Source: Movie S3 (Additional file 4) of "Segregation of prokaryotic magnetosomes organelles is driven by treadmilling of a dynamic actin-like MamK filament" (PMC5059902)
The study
The authors use live fluorescence imaging, photobleaching, photoconversion and electron microscopy in the magnetotactic bacterium Magnetospirillum gryphiswaldense MSR-1 to ask how the chain of magnetosomes (membrane-enclosed magnetite crystals) is positioned and passed to daughter cells, and what MamK filaments do in this.

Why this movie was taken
It is the overview time-lapse of the mamK D161A mutant, in which a conserved aspartate in the ATPase domain of MamK is replaced by alanine. Wild type is filmed in another movie. Magnetosome chains are followed by MamC-EGFP, a tagged magnetosome protein (green). The paper does not say what the red signal is; it may be a false-coloured second channel. Single panel, live cells on an agarose pad, growing and dividing. Frames every 10 min for about 13 h (78 frames), played at 7 fps; no clock is printed. Scale bar 1 µm.

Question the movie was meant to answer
Where are the magnetosome chain signals in mamK D161A cells, and does their position change as the cells grow and divide?

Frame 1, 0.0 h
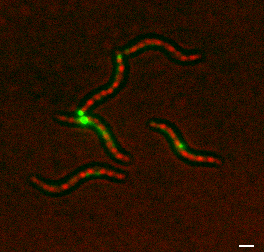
These are spiral cells of *Magnetospirillum gryphiswaldense*, which make magnetite crystals inside membrane vesicles and line them up as a compass needle; MamC-EGFP sits on those vesicles and reports where they are. In wild type, MamJ is thought to tether the vesicles to MamK filaments. The chain lies near midcell, is split at division, and each half then has to travel from the daughter's new pole back to its middle. Here the D161A substitution should impair ATP hydrolysis by MamK, so the movie asks whether filaments that probably turn over poorly can still position and recentre a chain.

At the start, position already varies between cells. The isolated cell on the right carries a compact focus near midcell, and the lowest cell a faint, stretched, off-centre signal. The upper pair meets end to end at a sharp kink, probably siblings at or just after division, and the lower of the two has MamC at that presumed new pole. Its other pole touches a neighbour, where two very intense foci lie, too bright and close to assign fully; that neighbour also has a weaker streak along its middle. One frame cannot separate failed recentring from recent inheritance. The beaded second signal fills the cell bodies, perhaps cytoplasm or storage granules.

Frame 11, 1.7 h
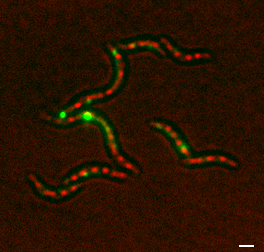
Three cells divide in this interval, and in each the compact MamC focus or streak passes to one daughter, leaving the sibling only weak, diffuse signal, about a third as much in two of the three pairs. The lowest cell and the uppermost cell have separated by 1.2 h, their new poles later sliding past each other. The isolated cell kinks at its middle and appears to be completing division. Its focus, formerly near midcell, ends beside the new pole of one sibling. In wild type, the chain is normally split at such a bend; here the magnetosomes probably lay to one side of the division plane.

The smaller intense focus travels about 1.2 µm with the elongating pole of the kinked pair's lower cell, so it can now be assigned there; the larger stays put in its neighbour. Neither moves toward midcell, consistent with poorly dynamic MamK, although an aggregate would also stay put.

The second signal's beads blur away with defocus, and its dark halos suggest transmitted-light contrast, perhaps from refractile storage granules, rather than a cytoplasmic label.

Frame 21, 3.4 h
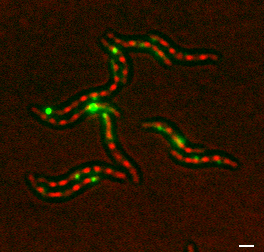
The magnetosomes stay where inheritance leaves them, and cells with little visible MamC gain foci. Two more cells divide. The kinked pair's lower cell splits by 2.9 h, the smaller intense focus still riding the old pole of one daughter while the sibling keeps a focus near its own old pole. Its neighbour separates between 3.0 and 3.4 h, cutting through the MamC streak: one daughter keeps the largest focus, and the other gets a streak starting at its new pole.

In the isolated pair, the focus that lay about 0.7 µm from the new pole at 1.7 h is now almost 2 µm from it, yet it stays about 2.7 µm from the old pole. New growth alone accounts for the shift toward midcell, so centring here needs no active transport.

The MamC-poor siblings gain foci: at the new pole in the lowest pair, and about a third of the way along the cell in the isolated pair. New synthesis, clustering of faint vesicles or refocusing could explain this. Inheritance is therefore unequal, and cells can later regain a visible cluster. Growth and division look unimpaired.

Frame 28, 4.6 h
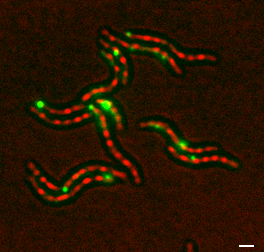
Both cells that carry the intense foci divide in this interval, and each focus goes whole to one daughter. The cell with the largest focus has separated by about 4.1 h, at a plane just beside the focus. The focus ends about 0.7 µm from the new pole of a short daughter, and the sibling keeps almost no MamC. The cell with the smaller intense focus separates by about 4.6 h, far from that focus, which stays at the old pole; its sibling keeps only a weak spot near its new pole. Nothing splits these clusters, as would be expected if they lie wherever growth left them.

Growth also sets positions elsewhere. In the uppermost pair, one sibling's MamC stays at its new pole and travels over 1 µm with it, tightening into a bright focus. In the other, a long MamC streak is left further inside as the pole beyond it advances. The streak-bearing daughter in the central group carries a bright spot outward at its growing tip. Material attached near a growing tip would ride outward, and material behind the growth zone would be left interior, consistent with poorly dynamic MamK filaments failing to correct either position.

In the lowest pair, one focus follows its new pole. The other has shifted along as its cell lengthens and now sits at a sharp bend, probably a division site, though separation is not resolved.

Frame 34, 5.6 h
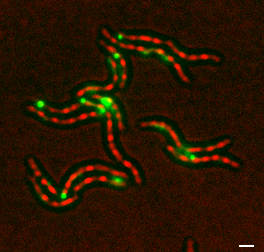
Division again leaves magnetosomes at poles, and nothing visibly brings them back to midcell. In the lowest pair, the bent cell I thought was dividing has now separated: its MamC focus caps the new pole of one daughter, while the facing daughter end shows none. The cell alongside also separates, by 5.6 h. Its focus stays near the far pole of one daughter, leaving the other with little detectable MamC. Unequal inheritance therefore follows both from a focus passing to one side of the septum and from a focus parked far from it.

In the isolated pair, the upper cell folds sharply beside its focus, probably while dividing. The focus becomes diffuse from about 5.1 h; splitting, rearrangement or defocus could each explain this.

Elsewhere, the top pair's polar focus and the central long cell's polar focus advance with their growing tips, while the two intense foci stay put. This suits MamK filaments that hold magnetosomes without repositioning them, although MamK itself is not visible here. A clump brightening where a neighbour's pole meets the long cell cannot be assigned.

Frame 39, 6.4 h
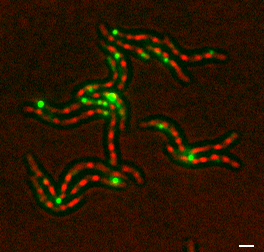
Division still distributes magnetosomes according to where they happen to lie relative to the septum. In the top pair, the cell with the long MamC streak divides through it: one daughter carries a clump at its new pole, the other a streak and a focus further inside. Its companion also appears to separate at its kink, leaving the bright focus far from the septum. The other half shows a small focus only at 6.4 h, too brief to call new assembly.

The long cell below the central cluster separates by 5.9 h in a region without visible MamC, so its outer daughter has none detectable.

The unassigned clump resolves into one spot at the neighbouring cell's tip and a row of foci in the adjacent cell. The isolated cell's streak also sharpens into a focus. Clustering or refocusing could explain both.

The lowest pair's capping focus rides its advancing pole about 0.5 µm. The largest focus shifts by a similar distance, probably pushed along with its cell body as the crowded neighbours grow, while its new pole extends past it; the smaller intense focus does not move. Attachment without effective recentring still fits.

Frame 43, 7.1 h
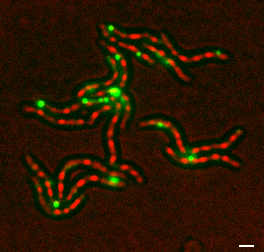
One magnetosome cluster moves inside its cell, while division again proceeds without regard to where the magnetosomes lie. In the top group, the new-pole clump condenses into one focus that ends about 0.5 µm further from that pole by 6.9 h, more than a micrometre from it. A focus in a neighbouring cell moves much less, so stage drift is not the cause. Tightening at the clump's inner edge and growth of the pole contribute, but a real inward step is likely. The focus still falls short of midcell.

The long lower cell of the left-hand central pair bends sharply and thins near its middle by 6.9-7.1 h, probably septating in a region with almost no MamC. The MamC spot at its inner tip fades by about 6.6 h. Neither half now shows a distinct focus, though dispersed or defocused vesicles could escape detection.

Elsewhere, polar foci in the top group and lowest pair still advance with their tips. The largest focus shifts about 0.4 µm together with its cell body, so it is carried rather than recentred. Attachment to poorly dynamic MamK, or simple aggregation, remains plausible for these.

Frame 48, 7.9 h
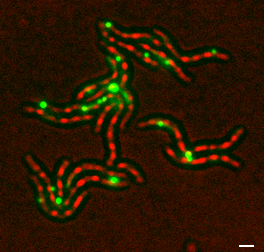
Division again hands MamC to daughters according to where it was parked. In the lowest group, the arched cell folds sharply at 7.3 h and has separated by 7.4 h, far from its bright polar focus. One short daughter keeps that focus at its far end; its sibling, whose new pole slides past, shows only a faint diffuse streak. The left-hand central cell has also separated by 7.3 h, confirming the septation I suspected, and neither half gains a distinct focus.

MamC becomes more compact elsewhere. The streak in one upper cell tightens into a focus by 7.8 h, two weak foci sharpen in adjacent lowest-group cells, and the isolated group's hazy signal becomes two touching spots where cells meet. Gathering of dispersed vesicles is plausible, but refocusing could explain the abrupt changes, and the new touching spot cannot be firmly assigned.

The upper-group focus that had stepped inward now shuttles along its cell: about 0.5 µm back toward the pole by 7.4 h, 0.3 µm inward at 7.8 h and outward again at 7.9 h, between two refractile granules. Polar foci nearby only creep with their tips, so this cluster is probably loosely tethered and drifting. The back-and-forth is not sustained recentring.

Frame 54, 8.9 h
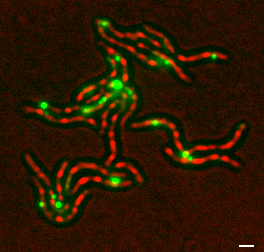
A cluster of magnetosomes shows that MamC can relocate faster than its cell grows, but without settling at midcell. In the upper group, the focus keeps shuttling: it lies about 0.5 µm further inward at 8.1 h, is back at 8.3 h, and at 8.4 h reappears another 0.8 µm outward, past a refractile granule and close to the pole, before fading into haze. Back-and-forth steps suit loose tethering and diffusion between obstacles; one focus fading as another appears would look the same. In Magnetospirillum magneticum AMB-1, ATPase-dead MamK, including D161A, likewise leaves both static and mobile magnetosomes (PMC5550748).

Elsewhere MamC is mostly carried along or outgrown. In the isolated group, one focus moves outward with its elongating cell, staying about 1.5 µm from the tip, and the two touching spots ease apart as cells slide, so they probably belong to different cells. The largest focus, about 0.7 µm from its cell's new pole at 4.6 h, now appears about 2.5 µm from it and near midcell, because that pole has grown past it.

The upper-right cell appears to separate at its kink, leaving its focus near the far pole of one daughter.

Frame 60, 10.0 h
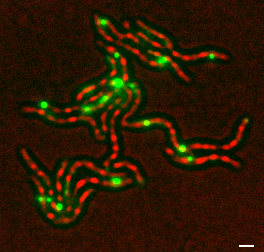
The upper-group magnetosomes that jumped toward a pole cannot be followed as a separate focus in this interval. From about 9.5 h a brighter clump forms where that pole touches the next cell, whose own focus already sat there. Overlap of the two cells' MamC is the simplest reading, although vesicles gathering could add to it. Nothing reappears toward midcell.

Beside it, the uppermost cell appears to divide by 9.5 h. Its new poles slide past each other, and the MamC focus stays at the far end of one daughter, leaving the other without a distinct focus.

Growth still carries MamC elsewhere. In the isolated group, one focus advances about 0.6 µm with its tip, staying 1.5 µm behind it. The touching spots separate to about 0.8 µm, supporting my assignment to different cells. In the lowest group, the small focus beside the bright polar one changes its spacing by only a few tenths of a micrometre as the neighbouring cells shift, which is not directed transport. The largest focus barely moves.

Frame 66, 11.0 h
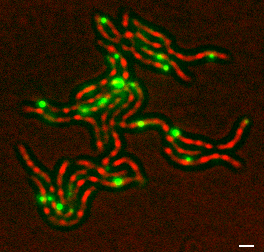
Sliding cell bodies, more than internal transport, move MamC here. In the isolated group, the intense focus shifts about 1.2 µm, but it stays at the end of its cell while a neighbour's elongating tip slides past beneath, so that pole is probably being pushed aside with its magnetosomes attached. The next focus along the chain of cells shifts about 0.4 µm with its cell, still roughly 1.4 µm behind the tip.

In the upper group, the bright clump resolves by 10.5 h into two foci in adjacent cells, which confirms that the brightening was largely overlap. One of them caps the pole of the cell whose cluster had jumped outward, so that cluster has probably ended at the pole.

The arched cell in the lowest group has divided by 11.0 h, its new poles sliding past each other; the faint streak stays with one daughter. The largest focus remains fixed.

The upper-right focus blurs at 10.3–10.6 h and returns in place, as defocus would produce, so brief haze elsewhere need not mean chain disassembly.

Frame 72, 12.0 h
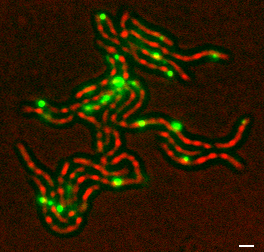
Magnetosomes mostly stay with whichever part of the cell holds them, so growth, sliding and division still set their positions. In the isolated group, the cell behind the intense focus completes division between 11.0 and 11.3 h, about 1.8 µm from its own focus, so one daughter gets the focus and the other no distinct MamC. The intense focus shifts about 0.5 µm with its cell end as the neighbouring tips extend beneath it. In the lowest of those neighbours the focus holds while its pole grows on, so the gap to the tip widens by about 0.3 µm: passive outgrowth again. In the upper group, the pole-capping focus rides its advancing tip about 0.5 µm.

Two foci in the central cluster shift together by about 0.2 µm, keeping their 1.3-1.4 µm spacing, as expected if cell movement carries them. The largest focus stays fixed.

A left-hand central cell, whose only visible MamC is a streak far from its bend, separates at that bend by about 11.6 h, so septation probably does not require a visible cluster there. The uppermost cell, which showed only weak shifting spots from about 10.6 h, has a brighter focus about 1 µm from its tip from 11.8 h; new assembly, clustering or refocusing could explain it.

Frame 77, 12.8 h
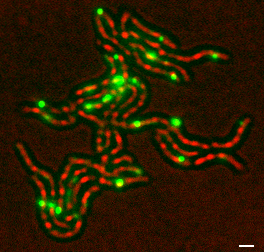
Division and the contact of crowded cell ends rearrange the cells above the lowest group, and the magnetosomes go with them. The sharp hook there is two cells touching end to end, because the cell carrying the bright focus had grown its pole up to the tip of the outer cell. Between 12.3 and 12.5 h the outer cell, narrowing at its middle since about 12.0 h, separates there; its distal half appears to swing inward, with faint MamC still at its old tip. The bright focus stays in place in its own cell while that cell's freed pole straightens outward. Crowding had probably stored bending strain that septation released.

In the isolated group, the lowest focus-bearing cell appears to separate by 12.8 h, leaving its focus about 0.6 µm from the new pole while the opposite pole has grown on to more than 2 µm away. The topmost polar focus rides outward with its tip by about 0.4 µm. The uppermost cell's small focus persists and brightens, so it was not a passing refocus.

Over almost 13 h, MamC has been carried, outgrown and unequally inherited, and in one cell it shuttled and jumped to a pole, with no sustained recentring. This fits D161A filaments that hold most magnetosomes but turn over poorly, though MamK was never visible and aggregation remains possible.

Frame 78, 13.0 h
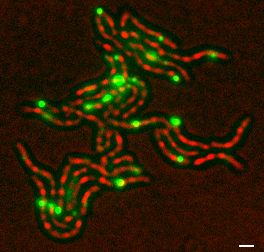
In the last ten minutes, two crowded cell ends slip free of their neighbours, and the magnetosomes stay with the cell bodies. Beside the central cluster, the cell with the weak MamC streak had curled its new pole up against the cell above, which carries the smaller intense focus. That pole, formed at the division by 11.6 h, now swings out by about 0.4 µm under its neighbour. Neither the streak nor the intense focus moves, so both cells keep their magnetosomes about 2 µm or more from these ends.

The cell carrying the next focus along the cluster also loses its hooked end and straightens as its tip slides past the cell it pressed against. Its focus shifts by less than 0.1 µm. It had divided only about two hours earlier, so release of bending strain is more likely than a new septation.

In the upper group, one near-polar focus moves about 0.2 µm outward. Several weak spots appear or fade, within the range of focus changes.

The movie ends without recentring, as expected if D161A filaments cannot reposition chains, though this movie contains no wild-type cells for comparison.

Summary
Magnetosomes in these cells mostly go where growth, division and cell sliding take them. In wild type, pole-to-midcell treadmilling of MamK filaments is needed to bring each inherited half-chain back to midcell (PMC10653835). In the related strain AMB-1, MamK D161A lacks ATPase activity and forms non-dynamic filaments (PMC5550748).

At 0 h, MamC-EGFP marks a focus near midcell in one cell, a presumed new pole in another, and off-centre or intense clusters elsewhere. By 1.7 h, siblings inherit unequal MamC, and some septa later cut through streaks (3.0-3.4 and 6.4 h). The cells with the two intense foci divide at about 4.1 and 4.6 h, and each focus goes whole to one daughter. Polar foci ride advancing tips, while interior foci become less polar as the pole grows past them. One upper-group focus shuttles by about 0.5 µm between 6.6 and 8.3 h, then jumps toward a pole. Sliding cells displace attached foci around 11.0 h, and crowded ends swing free at 12.3-13.0 h, without recentring. Total MamC signal rises at least fourfold while cell area grows about threefold, so the cells probably keep making MamC.

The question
MamC signals lie mostly at or near poles or elsewhere off-centre, usually as compact foci. Their positions do change: tips carry them (4.6-7.1 h, 12.0 h), poles outgrow them (3.4 and 12.0 h), and division redefines which pole is near (4.1, 5.6 and 12.8 h). The largest focus, left 0.7 µm from a new pole at 4.6 h, appears near midcell by 8.9 h only because that pole grew about 2 µm past it. One focus moved within its cell, back and forth and then to a pole. No focus shows sustained movement to midcell.

In the study's separate wild-type movie, by contrast, the halves of a chain in a dividing cell move from about 1.2 to 3.1 µm apart within 95 min. Here the answer is clear for isolated cells and partial overall, because crowding, defocus and 10-min sampling obscure some lineages. Without visible MamK, the movie cannot show that lost filament turnover is the cause.

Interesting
1. One focus shuttled by about 0.5 µm between two refractile granules and then jumped 0.8 µm poleward after 8.3 h, while neighbouring foci held still. Some clusters may be only loosely tethered and diffuse until obstacles or the pole stop them, although alternating clusters in and out of focus would look alike. Confidence that it moved is moderate. Faster z-stacks with photoconverted MamC could track one cluster, and *mamJ* or *mamK* deletions would test tethering.

2. Daughters with little visible MamC later showed foci (3.4 h; the uppermost cell, weakly from 10.6 h and brightly from 11.8 h). They might build new magnetosomes or gather faint vesicles. Confidence that foci appeared is moderate, but low for the cause. Photoconverting old MamC would separate new from inherited protein, and correlated electron microscopy would show whether foci contain crystals or aggregates.

3. Cells fold sharply at division even without visible MamC at the bend (7.1-7.4, 11.6 h), yet some sharp hooks are only two cells' ends pressed together (11.0-12.3 h). Folding may therefore come from asymmetric septation or crowding rather than chain breakage. Confidence is moderate. Imaging FtsZ and membrane in nonmagnetic mutants, and in uncrowded microchannels, would test this.

